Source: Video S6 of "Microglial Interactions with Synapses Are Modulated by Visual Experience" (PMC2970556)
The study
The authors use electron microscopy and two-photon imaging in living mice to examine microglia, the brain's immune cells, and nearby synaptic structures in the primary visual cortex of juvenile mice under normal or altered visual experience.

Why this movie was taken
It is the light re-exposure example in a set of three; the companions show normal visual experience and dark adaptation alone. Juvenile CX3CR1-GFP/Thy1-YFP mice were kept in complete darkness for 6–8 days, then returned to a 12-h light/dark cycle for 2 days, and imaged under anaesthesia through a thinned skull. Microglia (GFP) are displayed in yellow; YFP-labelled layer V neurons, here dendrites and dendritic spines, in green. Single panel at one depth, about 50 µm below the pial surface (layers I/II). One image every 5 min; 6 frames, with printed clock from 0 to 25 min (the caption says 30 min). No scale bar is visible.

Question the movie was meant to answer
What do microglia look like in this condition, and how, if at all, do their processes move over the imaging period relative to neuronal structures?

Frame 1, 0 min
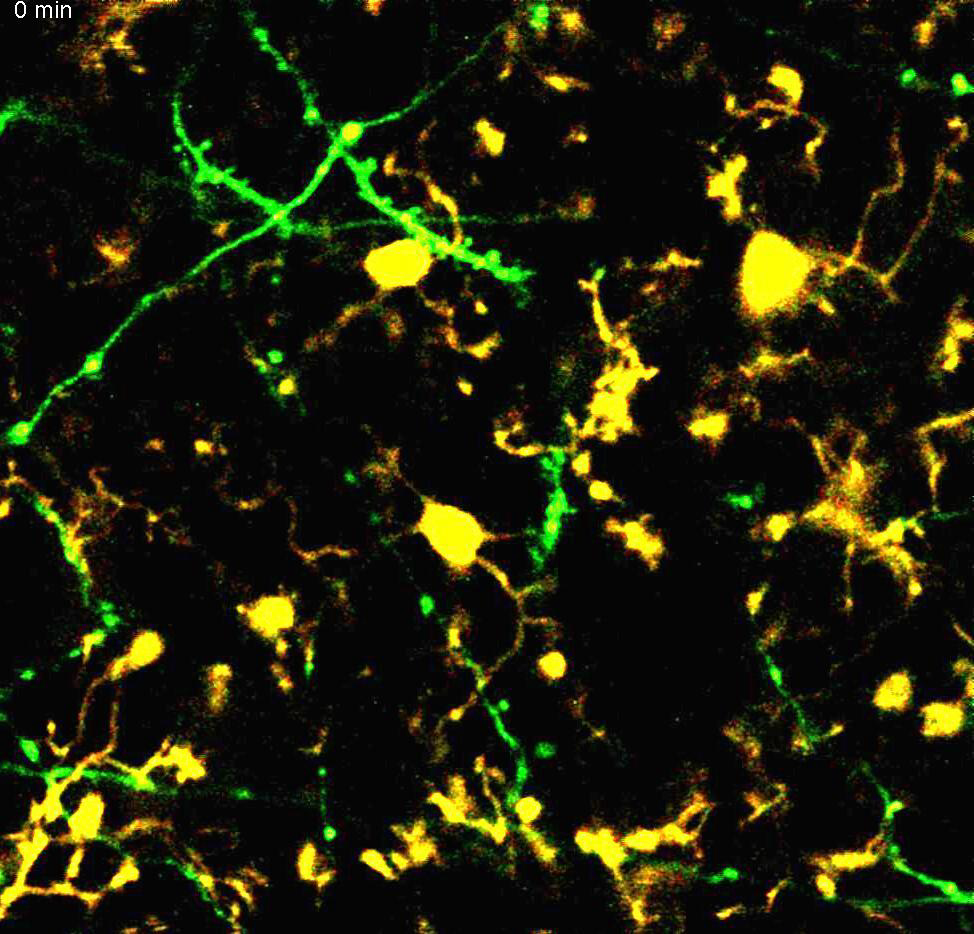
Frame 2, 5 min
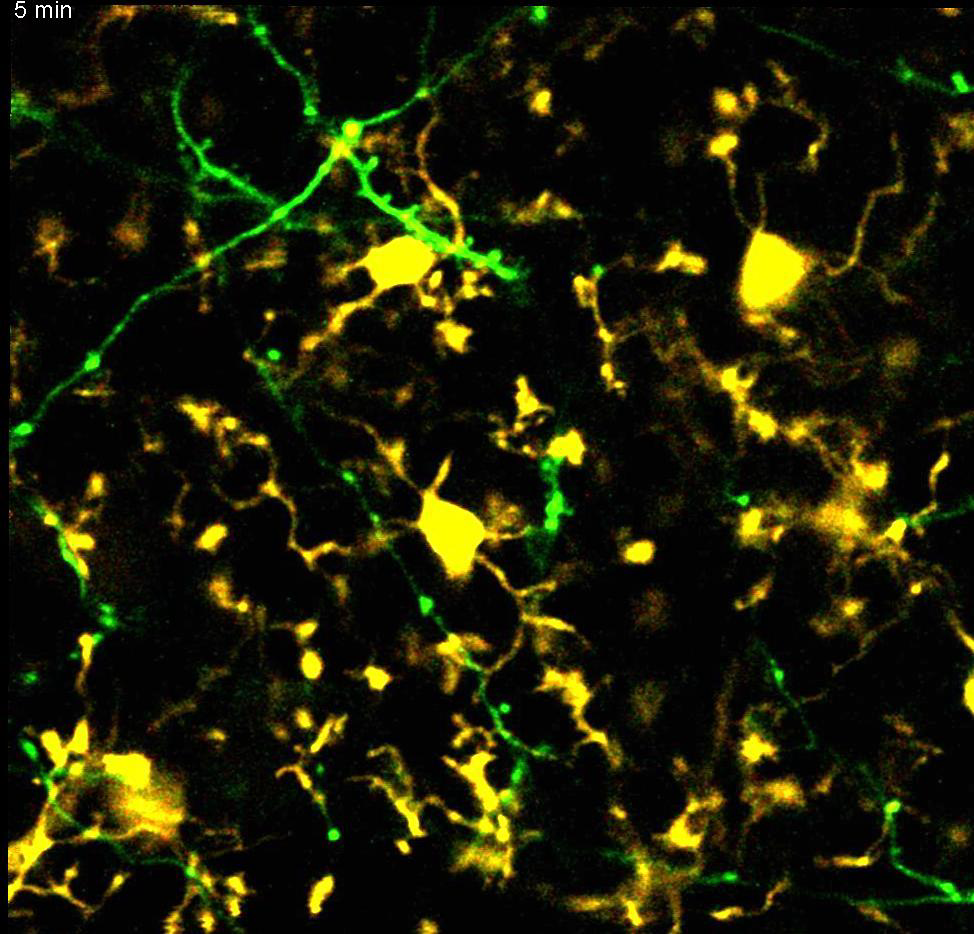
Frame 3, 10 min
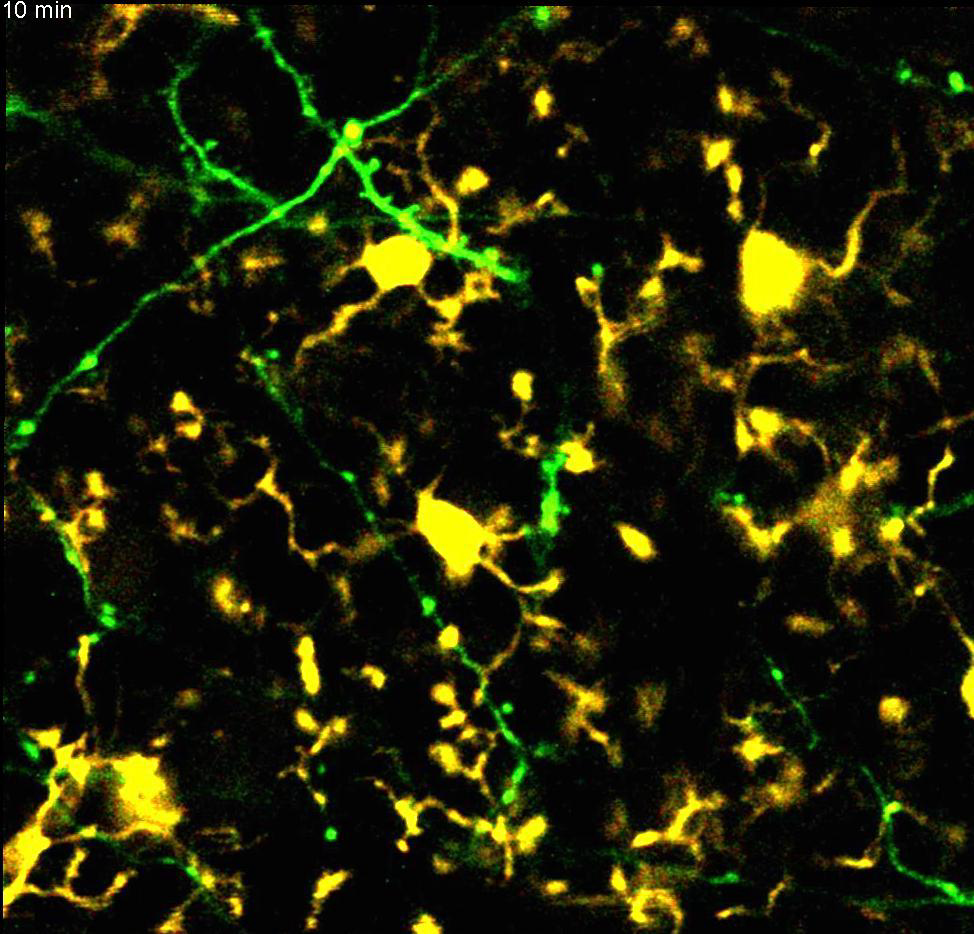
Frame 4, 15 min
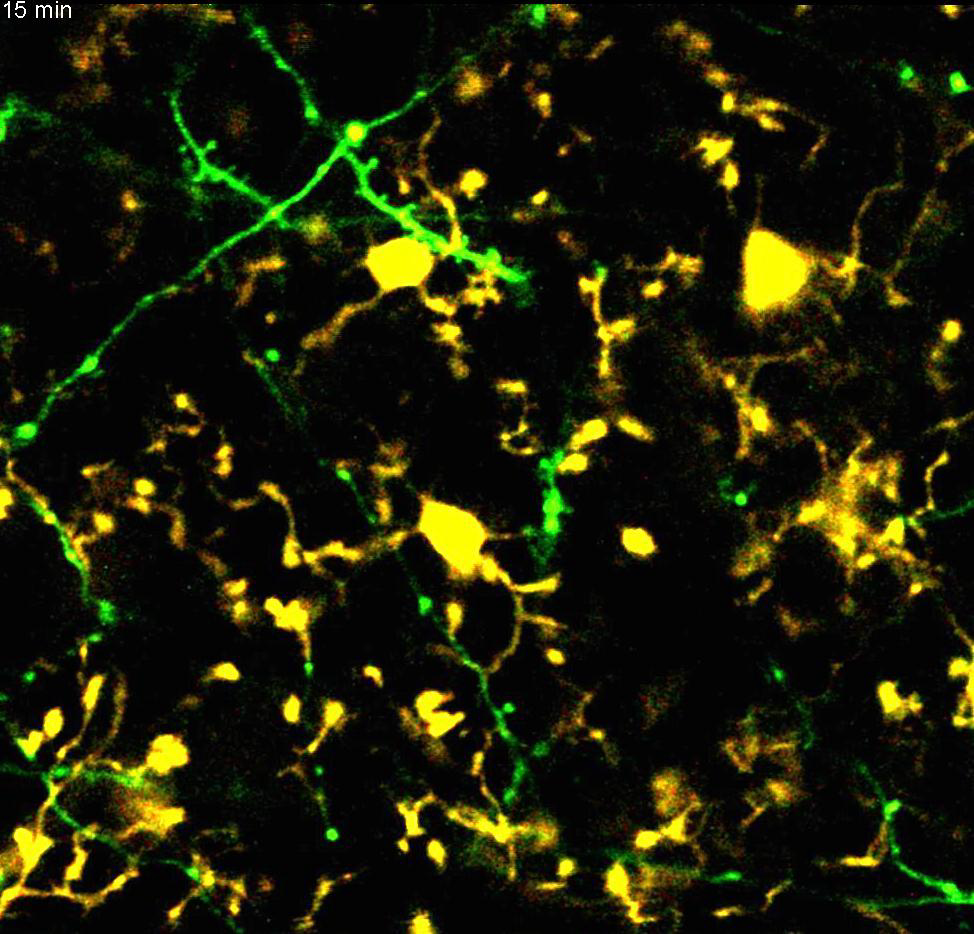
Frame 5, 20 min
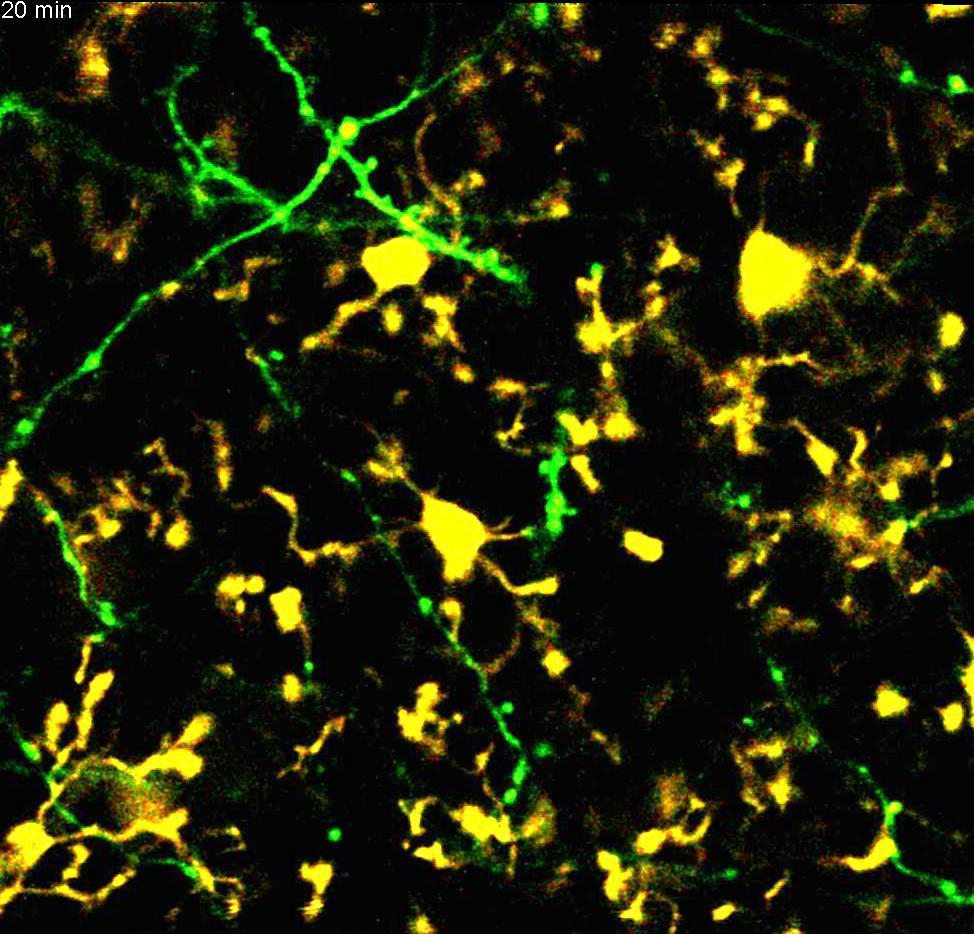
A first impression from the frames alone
The image labelled 0 min behaves like the one after 25 min. Frames: unrelated structures form smooth series only if 0 min is placed after 25 min. The blurred soma-like body fades from 5 to 25 min and is absent at 0 min. The YFP neurite beside it is missing at 5 and 10 min, returns from 15 min and is present at 0 min. The beaded neurite beside the central cell is continuous at 5-10 min, weaker by 25 min and only fragmentary at 0 min. The earlier notes report only about 28% shared microglial area between 0 and 5 min, about half between 25 and 0 min, and likeness to 0 min rising at every step. The caption says 30 min although the clock stops at 25. Inference: the first image may be the missing 30 min image, which would turn an apparent loop into one slow one-way change of depth plus motility. It would also remove the abrupt first step and every apparent revisiting event. A plane that drifted away and back remains possible.

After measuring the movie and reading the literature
Movie's first image is really its last
In this movie of brain immune cells the picture stamped 0 min is really the last one of the series: it fits only after the 25 min picture, and the paper's own supplementary figure prints the same six pictures in that order.

The raw acquisition times, which would settle this directly, are not available, and the YFP neurons alone do not order the images. The case rests on the microglia and on the paper's own figure.

Microglia keep reshaping their fine processes, so images close in time should look more alike than images far apart. In Video S6 this rule breaks at one place. Microglia in the image stamped 0 min are least like those at 5 min (correlation 0.48) and become more like it at each of the 5 steps, reaching 0.77 at 25 min. Among 360 possible orders, the smoothest puts 0 min next to 25 min; the printed order ranks 24th. In 15 of 16 field blocks the same order wins, and in 16 of 16 the image nearest to 0 min is 25 min.

The same test recovers the printed order in 2 of 2 companion six-frame movies, S4 and S5, and both z-stacks are in order. Video S1 shows the same fault: its 0 min image belongs beside 55 min in microglial shape (0.89 against 0.57 for 5 min). So 2 of the paper's 4 time-lapses are affected.

A path test cannot tell forward from backward, but the paper can. Figure S12C prints these six images with the movie's 5 min image first and its 0 min image last, labelled 25 min. Likewise, Figure 3A ends with the image that S1 stamps 0 min. I conclude that the last image was put first in S1 and S6. How this happened is inferred.

Two parts of the first reader's account need changing. The figure calls the image 25 min, not 30, and companion movies also have six frames under a '30 min' caption. And a smooth one-way focus change is not shown: the 15 min YFP image is closer to 25 than to 20 min, and the blurred body rebounds at 20 min.

For biology, the large jump in the first 5 min of Video S6 and the later 'return' of microglia are not real. With movie stamps, pixels changed are 15.8% over 5 min and 9.8% over 25 min; in figure order, 9.5% and 15.8%. The published index, 10% then 13%, runs in the direction of the figure order, so the motility conclusion is not called into question here. Figure 3A also seems to skip two images before its last panel, a visual match only. This is a warning for anyone reusing S1 or S6, not a new property of microglia.

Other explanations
(a) The focal plane moved away and came back, with 0 min truly first. For: YFP shows depth jitter and does not order the images. Against: Figure S12C order (6 of 6 panels), and microglial likeness to 0 min rising at 5 of 5 steps. About 0.015.
(b) The figure is wrong and the movie right. Against: pixel order agrees with the figure; S1 against Figure 3A shows the same direction of fault. About 0.01.
(c) A real burst of microglial motion in the first 5 min. Against: microglia would then have to return towards their starting shapes. Below 0.01.
(d) Registration or display differences make frame 1 look odd. For: its YFP is offset by about 1 px and its background is highest. Against: microglial offset is at most 0.25 px and correlation ignores linear gain; this cannot create branch positions shared by 25 and 0 min. Below 0.01.
(e) The path test favours rotations. Against: S4 and S5 give the printed order (2 of 2); both z-stacks fall off steadily from frame 1.

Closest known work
Nearest: PMC2970556 (source, opened): Figure S12C has the same six images in what I take to be the correct order. Left as new: that Video S6 disagrees with it, and that Video S1 has the same fault. PMC4717304 (review, opened): repeats the source's motility and contact conclusions; nothing in the passages read on frame order. PMC4786684 (P2Y12 and visual cortex plasticity; search result only, not opened): related biology, not this issue. Searches on dark-adaptation motility and on reordering images returned nothing about these videos.

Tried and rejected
Ordering by YFP alone, whole field and with microglia masked at three caps: not decisive. The same channel did not pick the printed order first in S5 by correlation (rank 3) nor the rotated order in S1, though it did in S4 (rank 1), so this null carries limited weight. Missing 30 min frame: not supported by S12C labels or the six-frame companions. Rotation in every video: rejected by S2, S3, S4, S5. Effect on published motility: whole-field change in S6 is 15.8% (0 to 5) and 9.8% (0 to 25) with movie stamps, 9.5% and 15.8% in figure order (threshold 60). The published 10% then 13% runs in the direction of the figure order, so I see no sign that the analysis used the wrong order; this is inference, as the paper measured single cells in five-plane projections and I have one plane of one animal.

